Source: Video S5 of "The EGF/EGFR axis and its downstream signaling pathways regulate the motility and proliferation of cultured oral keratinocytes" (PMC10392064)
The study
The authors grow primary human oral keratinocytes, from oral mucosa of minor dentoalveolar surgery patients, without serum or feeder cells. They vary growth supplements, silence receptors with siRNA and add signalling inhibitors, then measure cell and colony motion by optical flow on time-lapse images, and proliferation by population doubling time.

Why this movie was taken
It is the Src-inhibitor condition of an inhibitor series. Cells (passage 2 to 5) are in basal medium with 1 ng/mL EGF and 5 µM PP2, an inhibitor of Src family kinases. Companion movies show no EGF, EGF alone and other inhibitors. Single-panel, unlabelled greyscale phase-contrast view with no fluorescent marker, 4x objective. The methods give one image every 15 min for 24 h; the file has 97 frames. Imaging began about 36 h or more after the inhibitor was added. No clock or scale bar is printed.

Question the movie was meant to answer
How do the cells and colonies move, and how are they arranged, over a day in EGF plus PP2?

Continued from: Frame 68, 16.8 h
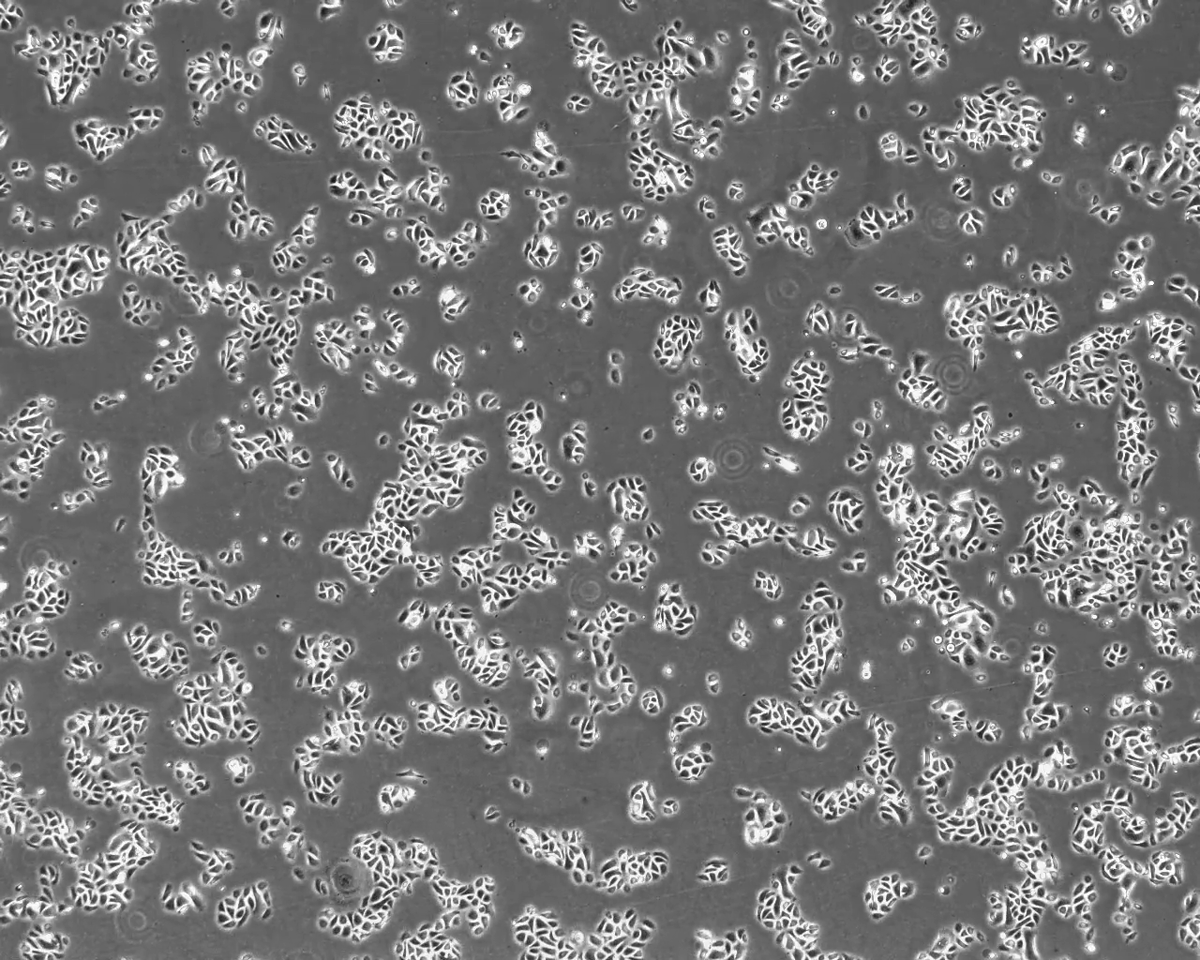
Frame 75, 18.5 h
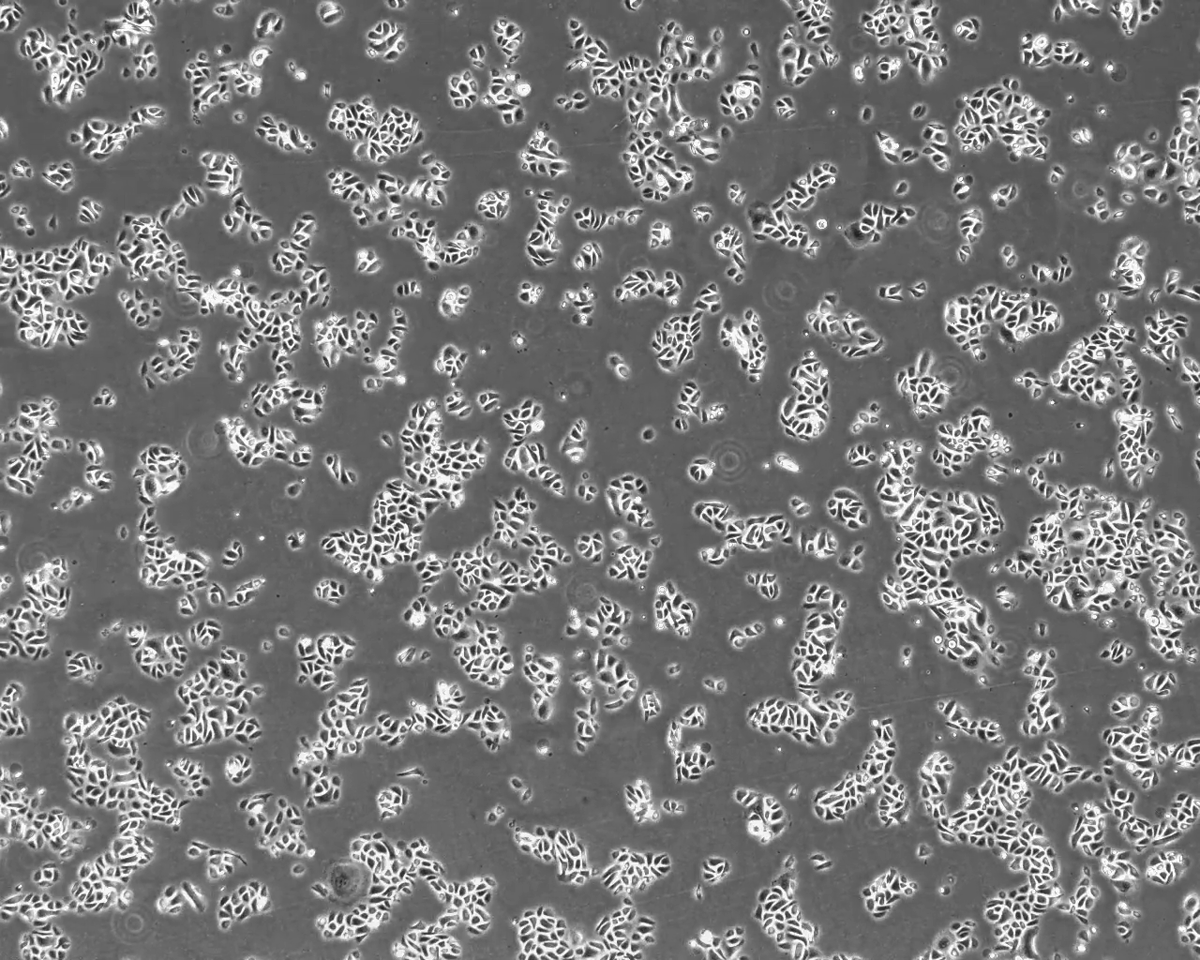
The keratinocytes are consolidating their largest islands by filling internal gaps and absorbing neighbours. In the large island right of centre, small cells close the spaces around the bright, stretched cells of its right lobe, and by about 18 h the lobe and main mass form one polygonal mosaic. The large island near the right edge takes in cells from its right-hand neighbour. Probably, crowding and cadherin contacts hold interior cells together while those at the rim still crawl.

Smaller links form too: the column below centre-right rejoins the island beneath it by about 17.5 h, and clusters lower left of centre line up as a chain. However, the curved strand below centre breaks into separate groups, and the column near the right edge shortens, thinning its new upper link.

The dark body at lower left looks broader and grainy again, which weakens the dying-cell reading without settling its identity. Motion remains local and undirected.

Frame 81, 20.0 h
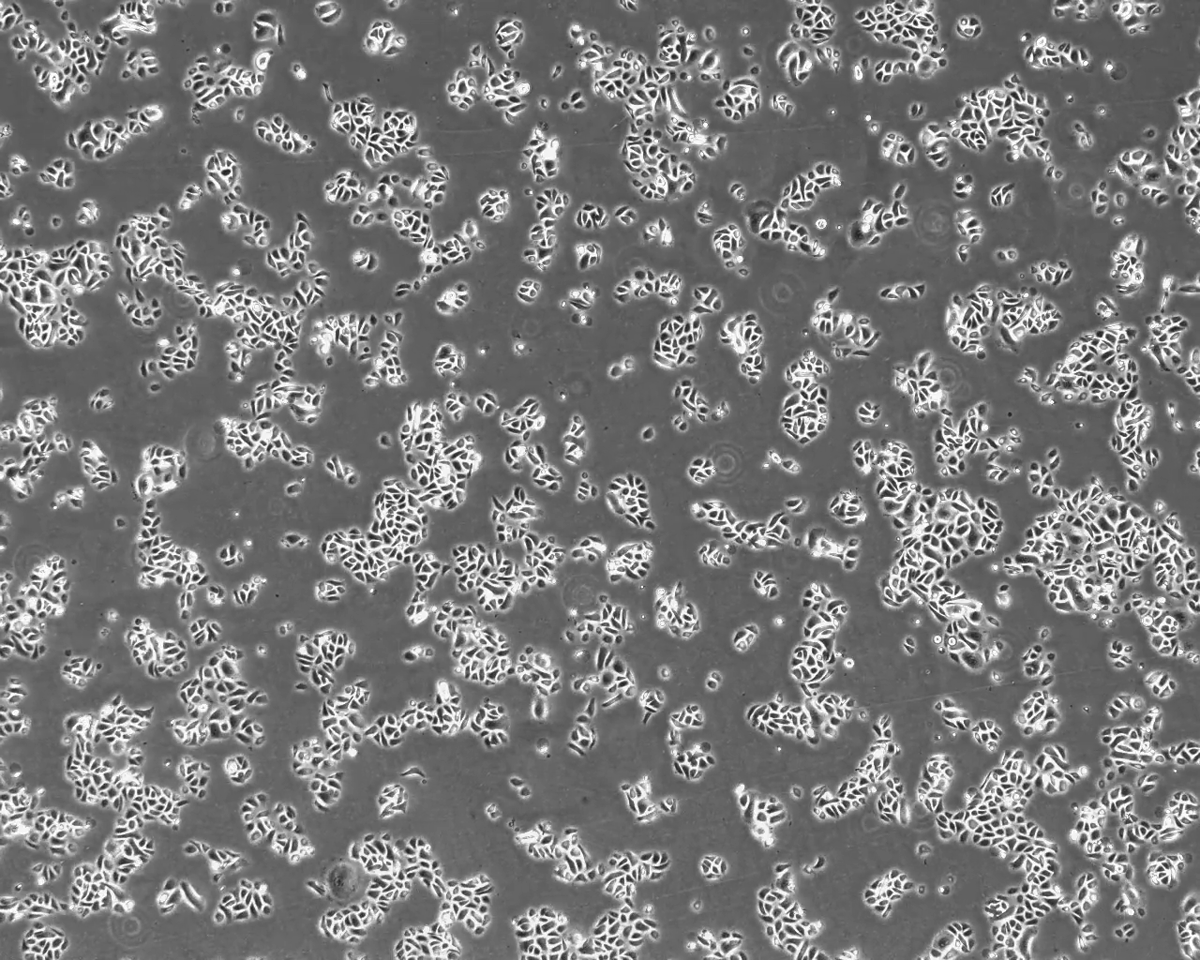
The keratinocytes are settling into broader, more even mosaics inside the largest islands, while slender groups still break. In the large island near the right edge, crowded, bright cells around the centre give way to more clearly outlined polygons by 20 h. The cells there are probably flattening and sharing space more evenly, although bright cells remain. The large island right of centre stays filled and keeps its bridge to the long-celled group. Bare substrate still separates these two neighbours, so proximity alone has not fused them.

Below that bridge, a short column pinches at its middle and by about 19.2 h becomes two rounded clusters. Two loose groups just right of centre draw into compact ovals, whereas the cluster above the large island opens into a ragged shape. Cortical tension and crawling probably still compete most visibly where few cells share the load. Near the right edge, the thinned column again meets the triangular island, so that weakening was temporary. Undirected motility continues under EGF plus PP2.

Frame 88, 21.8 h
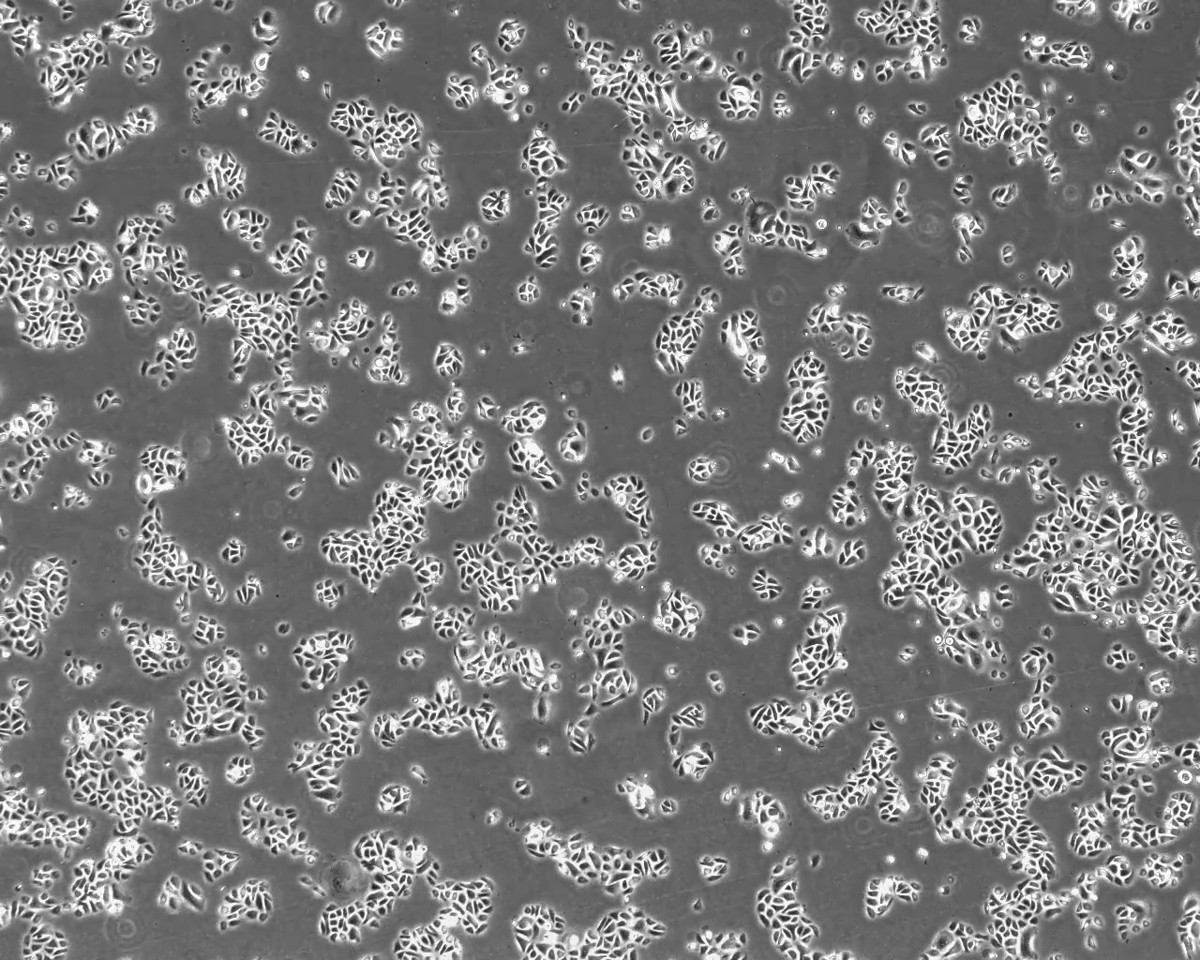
The keratinocytes keep consolidating some neighbourhoods while breaking nearby links, and even late in the day no island is final. Above the large island right of centre, the cluster that had turned ragged gathers its cells back into a compact mass, and small cells above the neighbouring right-hand island line up along its edge. Below, two small clusters join into a column by about 21 h, while the longer column to their left parts from the island beneath it. Near the centre, a compact oval opens into an arc that meets the neighbouring strand, making a hooked arm. Rim cells there probably resumed crawling and made junctions where they met neighbours.

The bridge to the long-celled group persists, but that group looks looser and includes bright, contracted cells, so its broader contact may not secure the whole tail. The two largest islands remain separated by a narrow gap. Under EGF plus PP2, motility continues without a shared direction.

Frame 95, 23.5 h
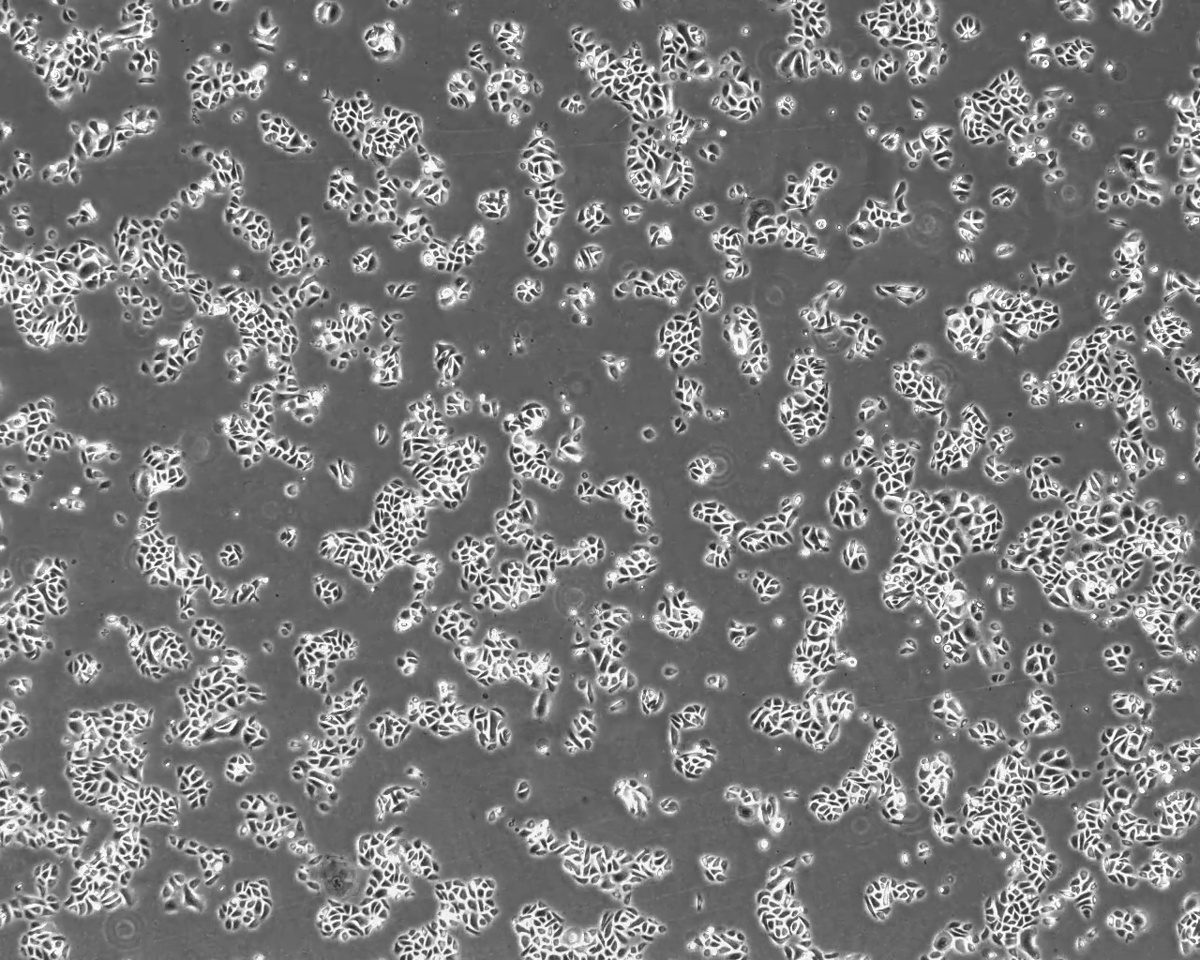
The keratinocytes near the end of the day as changeable islands on bare substrate rather than a sheet, but as larger islands that together cover about a quarter more of the dish than at the start. The short column joined by about 21 h narrows at its link and parts by about 23 h into two rounded clusters. The longer column to its left gathers in the small group above it, and just right of centre another group extends into a continuous V-shaped strand. The hooked arm near the centre appears to break, leaving a separate oval. On the cluster above the large island right of centre, a broad, flat edge cell contracts to a bright ring at 22.5 h and has re-spread 15 minutes later.

The broad bridge to the long-celled group has lasted since about 14 h despite that group's loose tail, whereas one earlier thin version failed within about an hour. Many shared junctions may resist crawling forces better than a few, but the cells now also step only about half as far as in the first hours, so weaker pulling could equally spare the link. The two largest islands still have not fused across their narrow gap.

EGF plus PP2 therefore leaves cells cohesive and still motile, with slow local rearrangement and no shared direction. The dark, grainy body remains unidentified.

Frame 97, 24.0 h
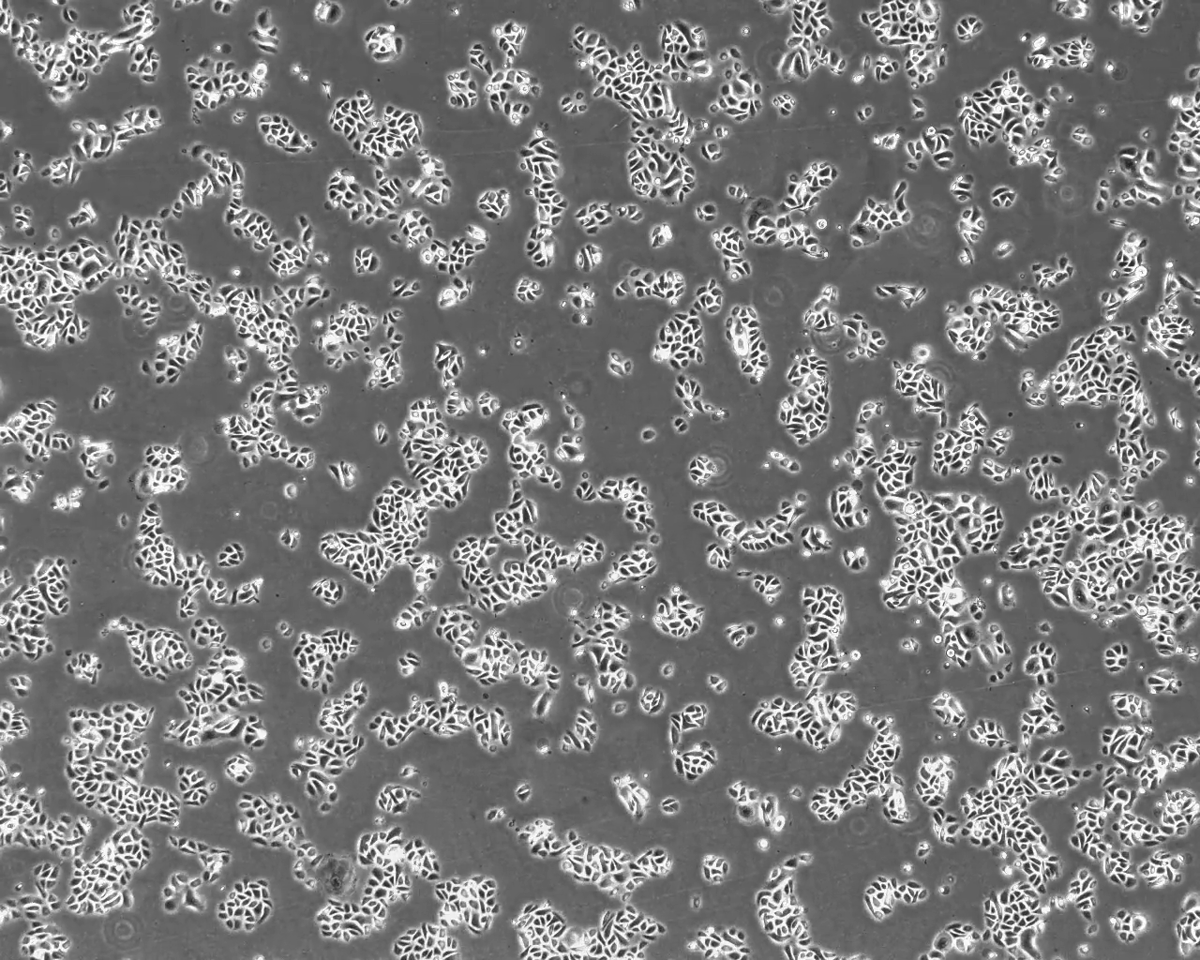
The keratinocytes keep moving to the last frame, but with steps only about half as long as those of the first three hours; this slower pace has held since about 13 h. In the lower centre, the strand of clusters holds as a continuous arc, and the V-shaped strand right of centre smooths into a shallower curve. At the left, the thin link beneath a compact cluster appears to part as that cluster rounds up. Above the triangular island near the right edge, an island opens a notch between its lobes. Crawling at the rim and tension through cadherin junctions probably still compete.

Above the large island right of centre, the broad, flat cell at the edge of the cluster becomes round and bright by 24.0 h. It did the same at 22.5 h and then re-spread without dividing, so another brief contraction is more likely than mitosis or detachment, though the movie ends too soon to show.

The broad bridge remains, and the two largest islands stay unfused. After a day in EGF plus PP2, cells still rearrange islands without forming a sheet or sharing a direction, so blocking Src family kinases, to whatever extent achieved, did not abolish motility or adhesion, although motility waned.

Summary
Oral keratinocytes balance substrate traction and protrusion against cortical tension and cadherin adhesion, and their islands probably record that balance. In EGF plus PP2 they began as many small, ragged islands with loose single cells between them (0 h). Within an hour, typical cells moved about half the spacing between neighbours, enough to exchange partners. Until about 13 h, links formed and failed repeatedly: the strand from the large island right of centre to its long-celled group parted, re-formed by 8.2 h and parted again by 9.5 h. Over the same hours motility fell, from about 4 h on, to roughly half its starting level by about 13 h, and then stayed there. From about 14 h consolidation became more evident: that link broadened and lasted, and by 18 to 20 h the largest islands had filled internal gaps to form polygonal mosaics. By 24 h cells covered about 28% more of the field, an automatic count of cell bodies had risen by roughly 40%, and islands of one or two cells had fallen by about half. Capture of neighbours explains the larger islands, but the higher count implies that division also added cells, although no single division was resolved. Small clusters still split and joined, and no sheet formed.

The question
This movie answers most of it. The arrangement is clear: cells live in cohesive, irregular islands and branching chains separated by bare substrate, which become larger and more compact over the day (0, 10.2 and 24.0 h). Movement is clear in kind: cells crawl locally, remodel edges and exchange neighbours, while many islands remain recognisable in nearly the same place, including the wedge left of centre (5.0 to 24.0 h). There was no shared direction, and motility declined early and then levelled off. Beside the companion movies, cells in EGF plus PP2 moved roughly two to four times less than in EGF alone and, clearly by the end, less than without EGF. Covered area grew by about 28%, against about 89% with EGF alone and 67% without EGF; the EGF-alone field nearly closed into a sheet. PP2 therefore probably suppresses more than the motility that EGF adds, but this is one field per condition, and starting density and donor could differ. Nor does the movie show how completely Src family kinases were blocked, and PP2 also inhibits TGFβ receptors (PMC4480700).

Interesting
1. Islands hold their place while their cells rearrange. Opposing cell tractions may cancel, or a few cells may anchor each island. I am fairly confident of the pattern, not its cause. Cell tracking, traction force microscopy and paxillin imaging, with and without PP2, would test this.

2. Links became more durable as the cells slowed. One link failed within about an hour when thin, a later thin version thinned but held from about 11.8 h, and from about 14 h it was broad and lasted to the end. Shared junctional load or weaker crawling forces could each explain this, and confidence is low because examples are few. Bridge width, lifetime and local speed could be scored together across the field, then E-cadherin perturbed or bridges cut by laser.

3. Large cells behave differently from their small neighbours. Long, bright ones in the right-hand islands gave way to a mosaic by about 20 h, though broad, flat cells still lie within it at 24.0 h. A large grainy cell at lower left, present from the first frame, rounded its centre at 13.5 h and was flat again by 18.5 h, so it is more likely a spread, perhaps differentiated cell than a dying one. Confidence is low to moderate. Higher-magnification tracking with involucrin, keratin and caspase-3 staining would distinguish these.

